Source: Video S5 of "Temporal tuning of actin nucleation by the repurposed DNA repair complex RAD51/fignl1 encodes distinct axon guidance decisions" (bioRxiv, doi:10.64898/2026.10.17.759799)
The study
The authors culture pieces of embryonic mouse retina (E14.5) and test how the guidance cue Wnt5a, the proteins fignl1 and RAD51, and β-catenin affect the growing axons of retinal ganglion cells.

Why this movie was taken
It tests the effect of extra β-catenin on axons from retina lacking the ventro-temporal part (contralateral-type axons). Four live DIC (transmitted light, no fluorescence) panels, one axon each. Left pair, labelled tdTomato: control axons expressing tdTomato alone, given PBS (vehicle) or Wnt5a. Right pair, labelled Δ90-βcat-ΔCT tdTomato: axons expressing a cytoplasmic β-catenin variant plus tdTomato, given PBS or Wnt5a. The main text calls the variant non-degradable; the video legend says degradable, probably a slip. Wnt5a is 300 ng/mL, added to the bath. Frames were taken every 15 s with a 40× objective; the legend says 15 min before and 45 min after addition, but the printed clock runs from 00:00:00 to 00:50:33 (apparently h:min:s), so the exact moment of addition is unsure. The legend gives a 10 µm scale bar; none is visible in the first or last frame.

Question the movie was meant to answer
How do the growth cone and axon behave over time with Wnt5a or PBS, and does the β-catenin variant change this?

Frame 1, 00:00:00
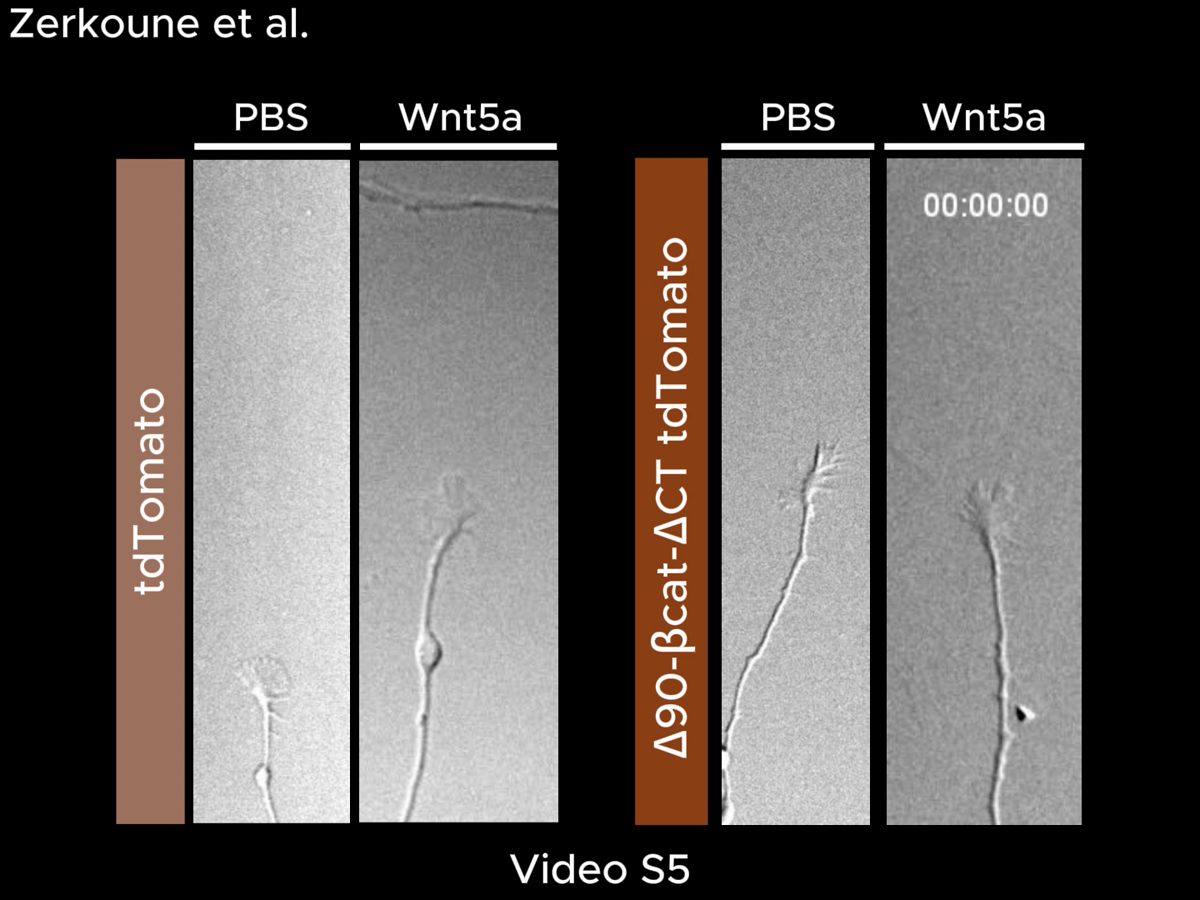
Each panel follows one retinal ganglion cell axon tipped by a growth cone, the motile ending that reads guidance cues. In growth cones generally, actin polymerises at the leading edge into filopodia and sheet-like lamellipodia and flows rearward. Adhesions couple that flow to the substrate to produce traction, and microtubules advance from the shaft to consolidate new axon. Cues steer growth by shifting this balance.

The experiment asks how contralateral-type axons respond to Wnt5a and whether extra β-catenin changes that. β-catenin links cadherins to actin and also acts in Wnt-dependent transcription. From its name, the variant probably lacks the N-terminal sites that mark it for destruction and the C-terminal transactivation domain, so it would mainly test cytoplasmic functions.

The clock is at zero, so this is probably the baseline before addition. All four axons end in spread growth cones, consistent with active growth. The control cone assigned to PBS has a broad fan with fine side protrusions behind it; the control assigned to Wnt5a has a fainter veil at a bent tip and a swelling along its shaft, perhaps accumulated cargo. Both variant axons carry filopodia-rich tips, so the variant does not prevent growth cone formation. A single frame cannot show advance, and shape differences between single axons may be ordinary variation.

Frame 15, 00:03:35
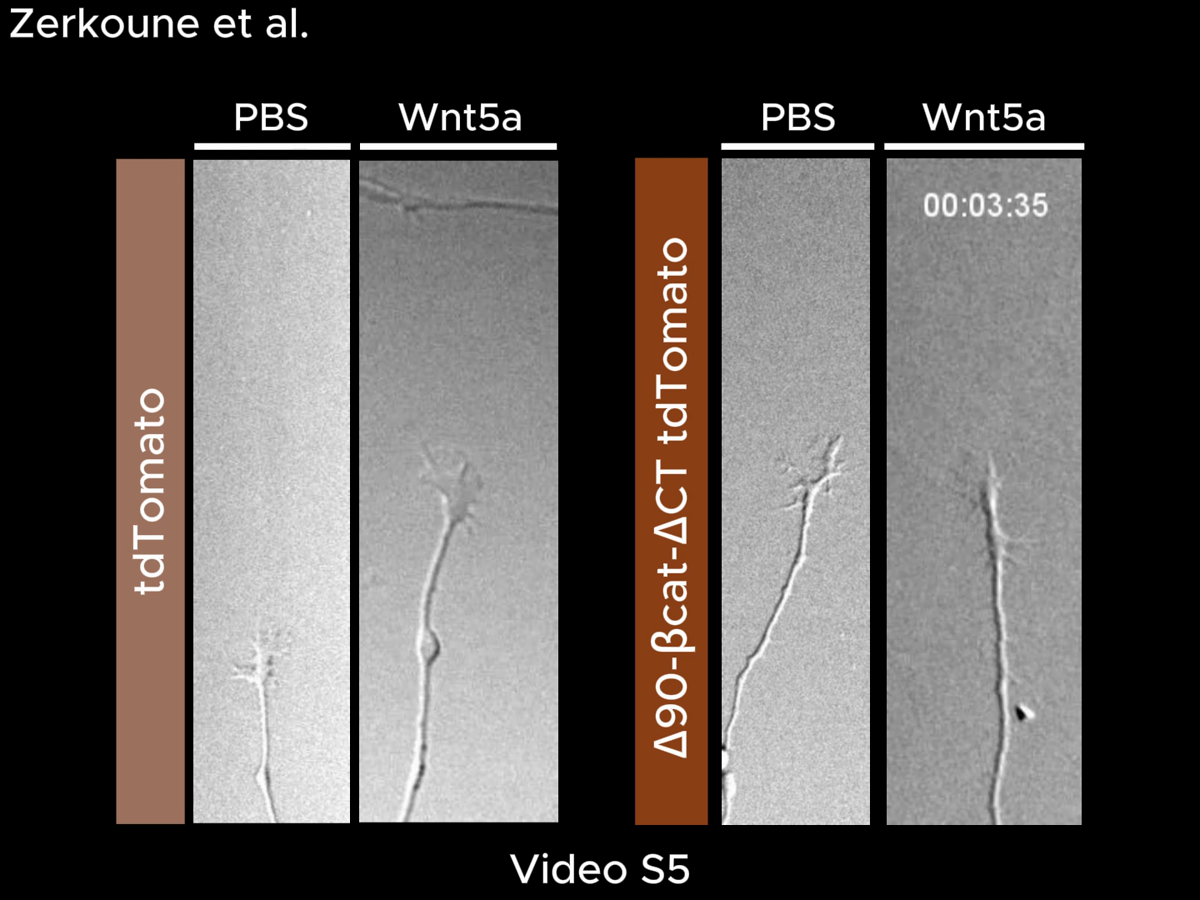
The growth cones are remodelling their actin edges within minutes while gaining little ground, in what is probably still the baseline. The control PBS cone replaces its smooth fan with spiky filopodia as the axon behind it lengthens slightly, probably because the lamellipodial veil withdraws between actin bundles. The control cone assigned to Wnt5a straightens its bent tip and spreads a broader fan a little farther forward. Its shaft swelling stays put, so it is not moving cargo at this timescale.

Among variant axons, the PBS cone repeatedly splays and shortens side filopodia with almost no net advance. The one assigned to Wnt5a narrows from a fan to a spear-shaped tip that reaches forward, while its shaft thickens behind it. This fits consolidation, in which microtubules probably fill the former cone as its edges withdraw. A long side protrusion from this shaft appeared and was lost within about two minutes. Because such narrowing probably precedes treatment, shape change alone will not later prove a Wnt5a response.

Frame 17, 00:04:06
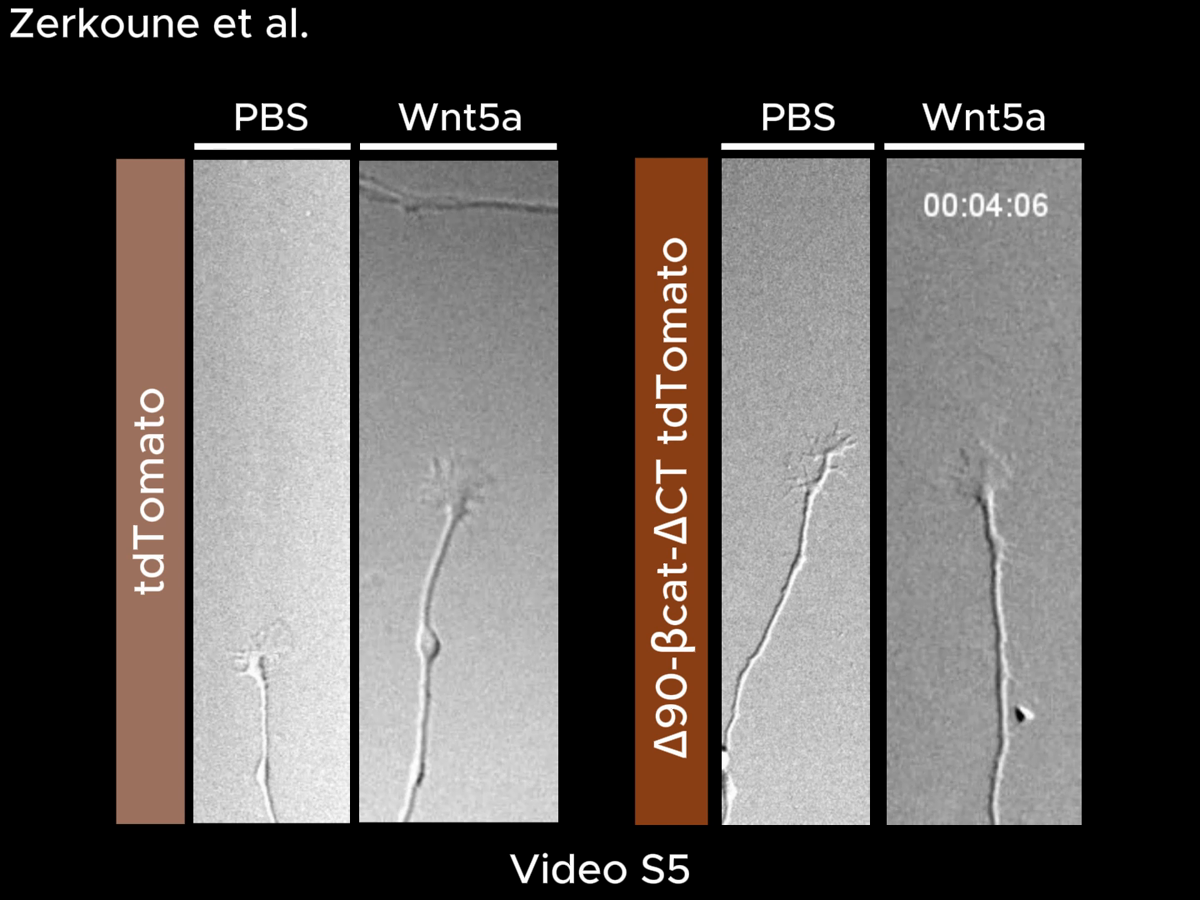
The growth cones switch between shapes within about half a minute, while the axon shafts gain almost no length. This speed fits actin assembly and withdrawal at the edge, too little time for much new axon to be built.

The variant axon assigned to Wnt5a reopens its spear-shaped tip into a fan of fine filopodia, then loses most of the side filopodia just behind it. This weakens my earlier consolidation reading: the narrowing was at least partly reversible, perhaps a brief pause in edge protrusion.

The control cone assigned to Wnt5a goes the other way, its broad veil giving way to splayed filopodia, probably because membrane withdraws between actin bundles. The control PBS cone regains a faint, rounded veil ahead of a compact neck. The variant PBS cone swings its leading process to one side without the shaft turning, which looks more like exploration than steering. Both genotypes remodel, so nothing here separates them yet.

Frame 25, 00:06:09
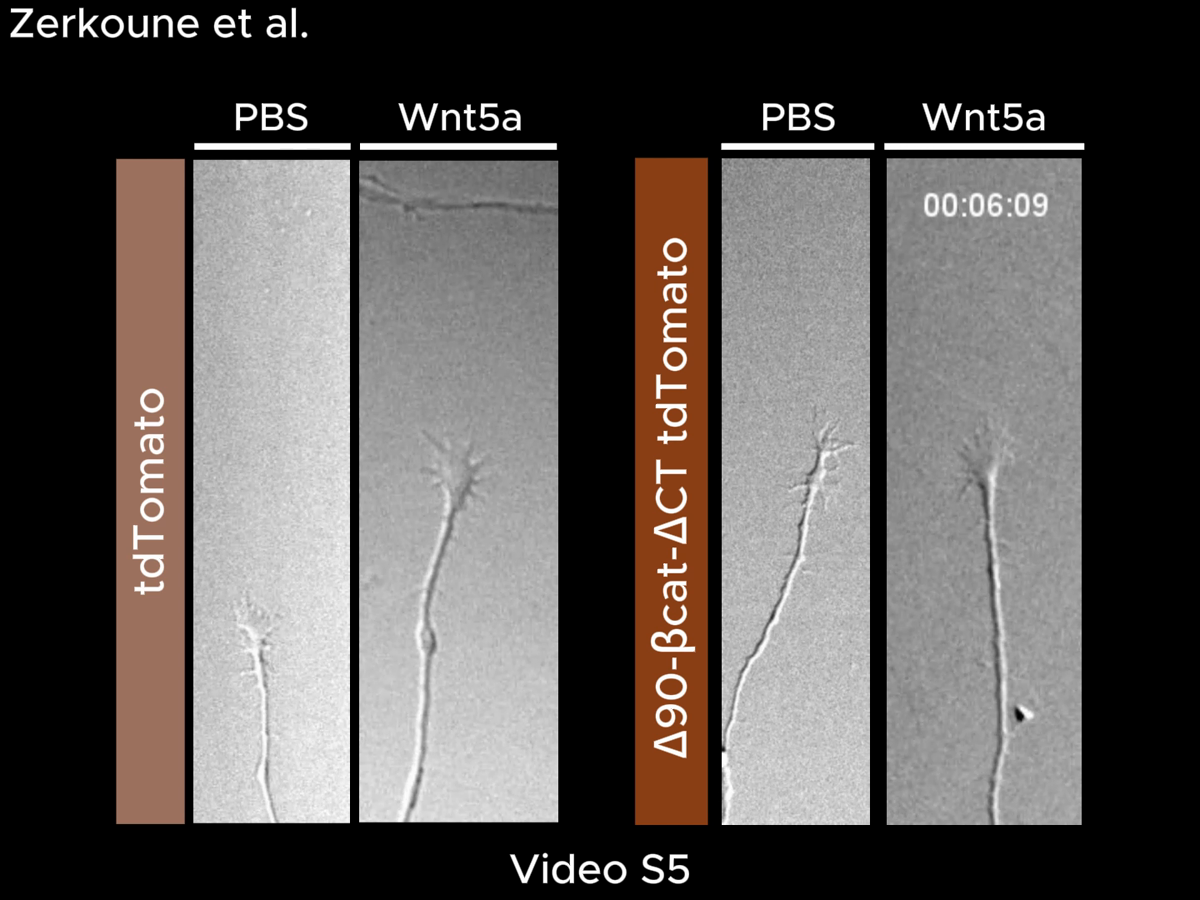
The axons now convert some of their edge activity into forward growth, probably still before the cue is added. The control PBS axon shows this best: its compact neck lengthens into a narrow segment studded with side filopodia, with a smaller spiky cone ahead. Probably microtubules and organelles enter the former cone as its veil withdraws, leaving some filopodia behind on the new shaft.

The control assigned to Wnt5a gains a little ground and reaches forward with splayed filopodia. Its shaft swelling stays in place but slims, so my earlier claim that it held no moving cargo was too strong; its contents may be redistributing.

Between variant axons, the PBS cone brings its sideways leading process back in line with the shaft, supporting exploration over steering. The cone assigned to Wnt5a keeps its fan and creeps forward as the shaft behind it becomes smoother. Extra β-catenin therefore does not prevent extension here, though one axon per condition cannot compare rates.

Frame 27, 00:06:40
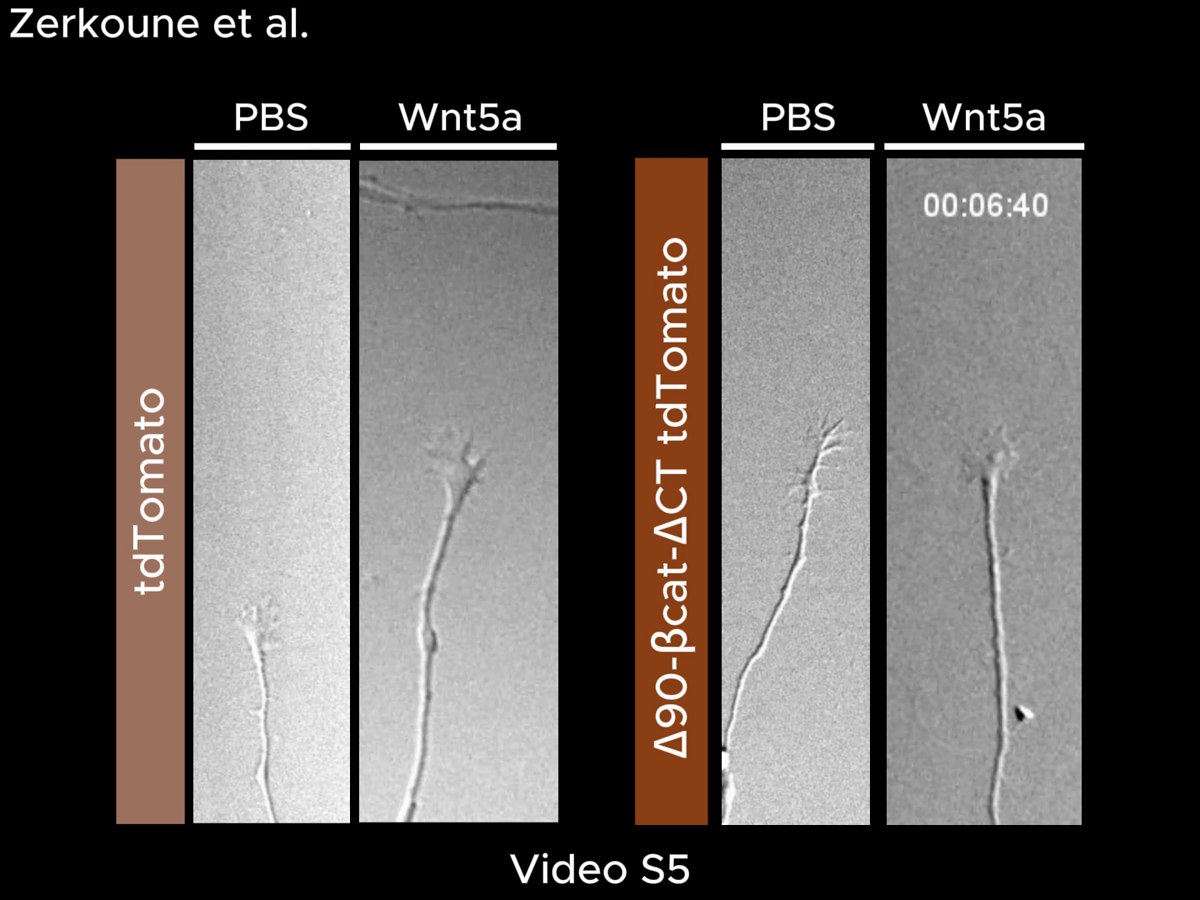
The growth cones rebuild their edges with little net advance over this half minute, and the clearest progress is in the control PBS axon. It loses most of the side filopodia along its new segment, leaving a smoother neck that widens into a small fan. This strengthens the consolidation reading: actin protrusion becomes confined to the tip, while microtubules probably stabilise the shaft behind.

In the control assigned to Wnt5a, splayed filopodia give way to blunter lobes, and one side of the cone thickens in line with the shaft. Organelles and microtubules may be entering that side preferentially, a possible prelude to turning, but the axon has not changed course.

The variant PBS cone lengthens a side filopodium, then angles several forward on the same side, while its rear filopodial cluster persists. The variant assigned to Wnt5a keeps its shaft end in place as its fan shrinks to a faint, uneven veil. If this is still baseline, such partial withdrawal is ordinary fluctuation.

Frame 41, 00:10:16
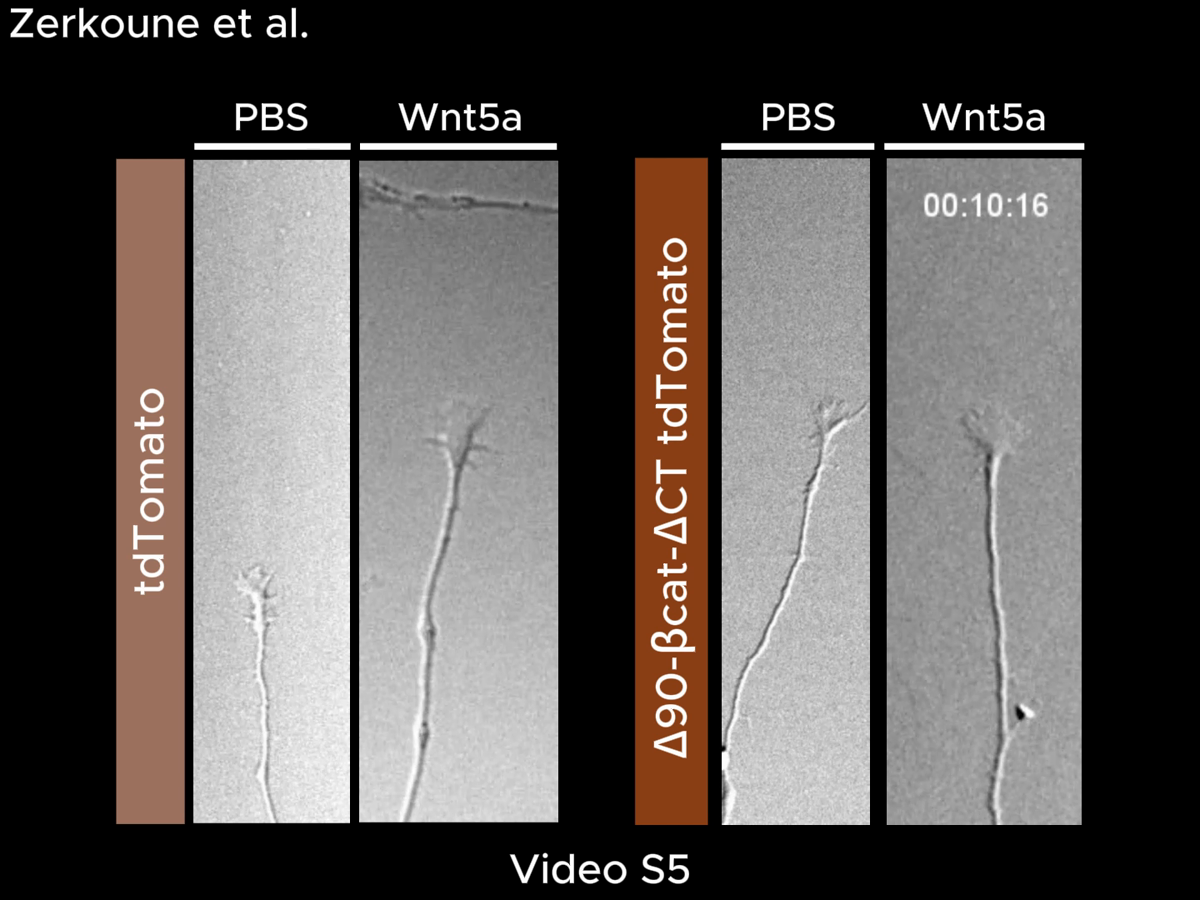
All four axons gain some ground, probably still before the cue is added, showing that edge remodelling is being converted into growth in both genotypes. The control PBS axon advances most clearly, mainly in the second half of the interval; short filopodia still line the neck behind its new tip, as in its earlier consolidation cycle.

The control assigned to Wnt5a extends straight ahead with a forked, spiky cone, so the thickened side I called a possible prelude to turning has not become a turn. Its shaft swelling shrinks further but stays in place. A second swelling appears farther back at about 08:28, moves toward the tip for about a minute and then settles, so it is probably a separate packet carried anterogradely rather than material shed by the first.

The variant PBS axon loses its rear filopodial cluster while its thick leading process bends sideways and lengthens. This weakens my exploration-only reading, but a small forward fan at the bend leaves direction unsettled. The variant assigned to Wnt5a rebuilds a broad, rounded veil after a lopsided phase and creeps forward, confirming that its earlier withdrawal was reversible.

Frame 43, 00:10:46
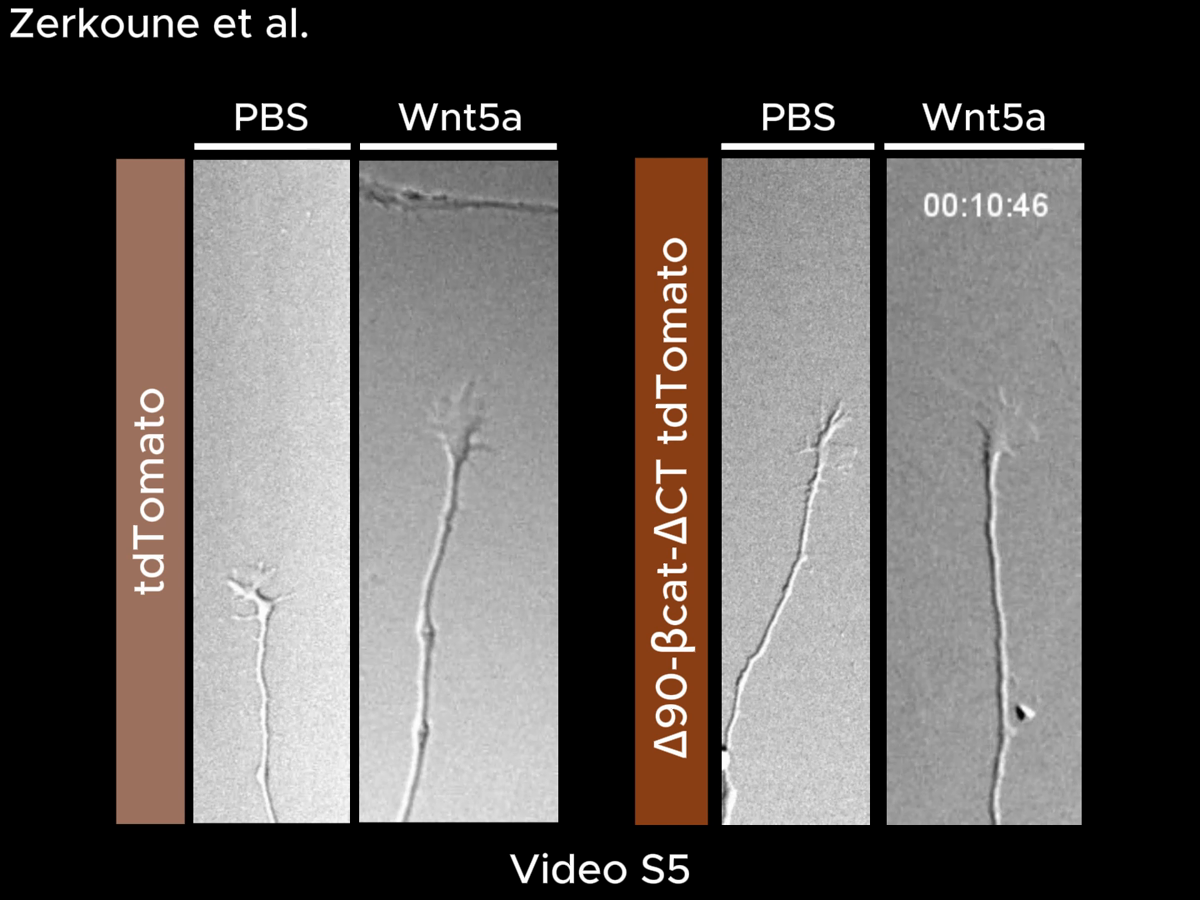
The growth cones are mostly redirecting edge protrusion over this half minute, with little new shaft. The variant PBS axon settles the direction left open earlier: its thick sideways process is gone within about 15 seconds, and the tip becomes a narrow, spiky process nearly in line with the shaft. This supports exploration over committed turning. The process probably swung back or was withdrawn before stable microtubules could fix a new course. Side filopodia remain at the former bend.

The control PBS cone clears most filopodia from its neck but opens into a lopsided fork without gaining ground, so consolidation behind and searching ahead can proceed together. The control assigned to Wnt5a pushes its faint front slightly forward. The variant assigned to Wnt5a replaces its rounded veil with long, splayed filopodia, perhaps as membrane withdraws between actin bundles, while its shaft end stays in place. No shaft retracts and both genotypes remain motile, so nothing here suggests a Wnt5a response.

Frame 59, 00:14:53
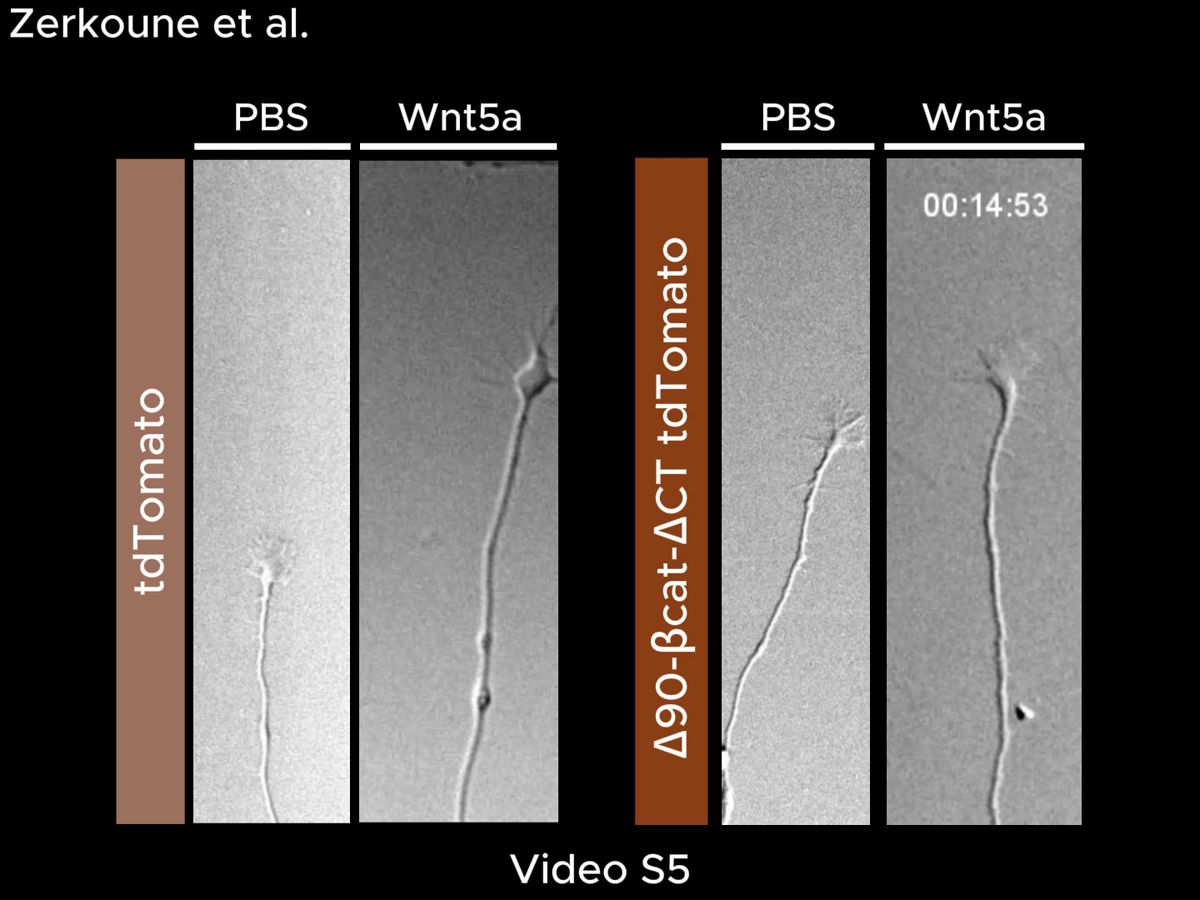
The control axon assigned to Wnt5a remodels its growth cone from a veil to a curved leading process by 13:36, then to a four-armed cone that it still has at 14:37. This is probably baseline behaviour, with protrusion concentrated in a few thick arms. At 14:53 most of those arms are gone and the cone is a compact, angular body with a few thin processes. In the same step the whole field and the illumination jump, and a substrate mark moves with the axon. This recording was therefore probably interrupted to add Wnt5a, and the compaction may be an early response. Once the field shift is allowed for, the cone itself has hardly advanced. The gap between the two shaft swellings shrinks, mainly as the front one moves back, supporting moving cargo.

The variant assigned to Wnt5a advances most, its shaft extending and curving slightly behind a persistent fan, so edge activity is becoming consolidated axon. The control PBS axon cycles through star, spear and fork shapes to a rounded veil with modest advance. The variant PBS cone again angles sideways without clear forward gain, and whether it is turning remains open.

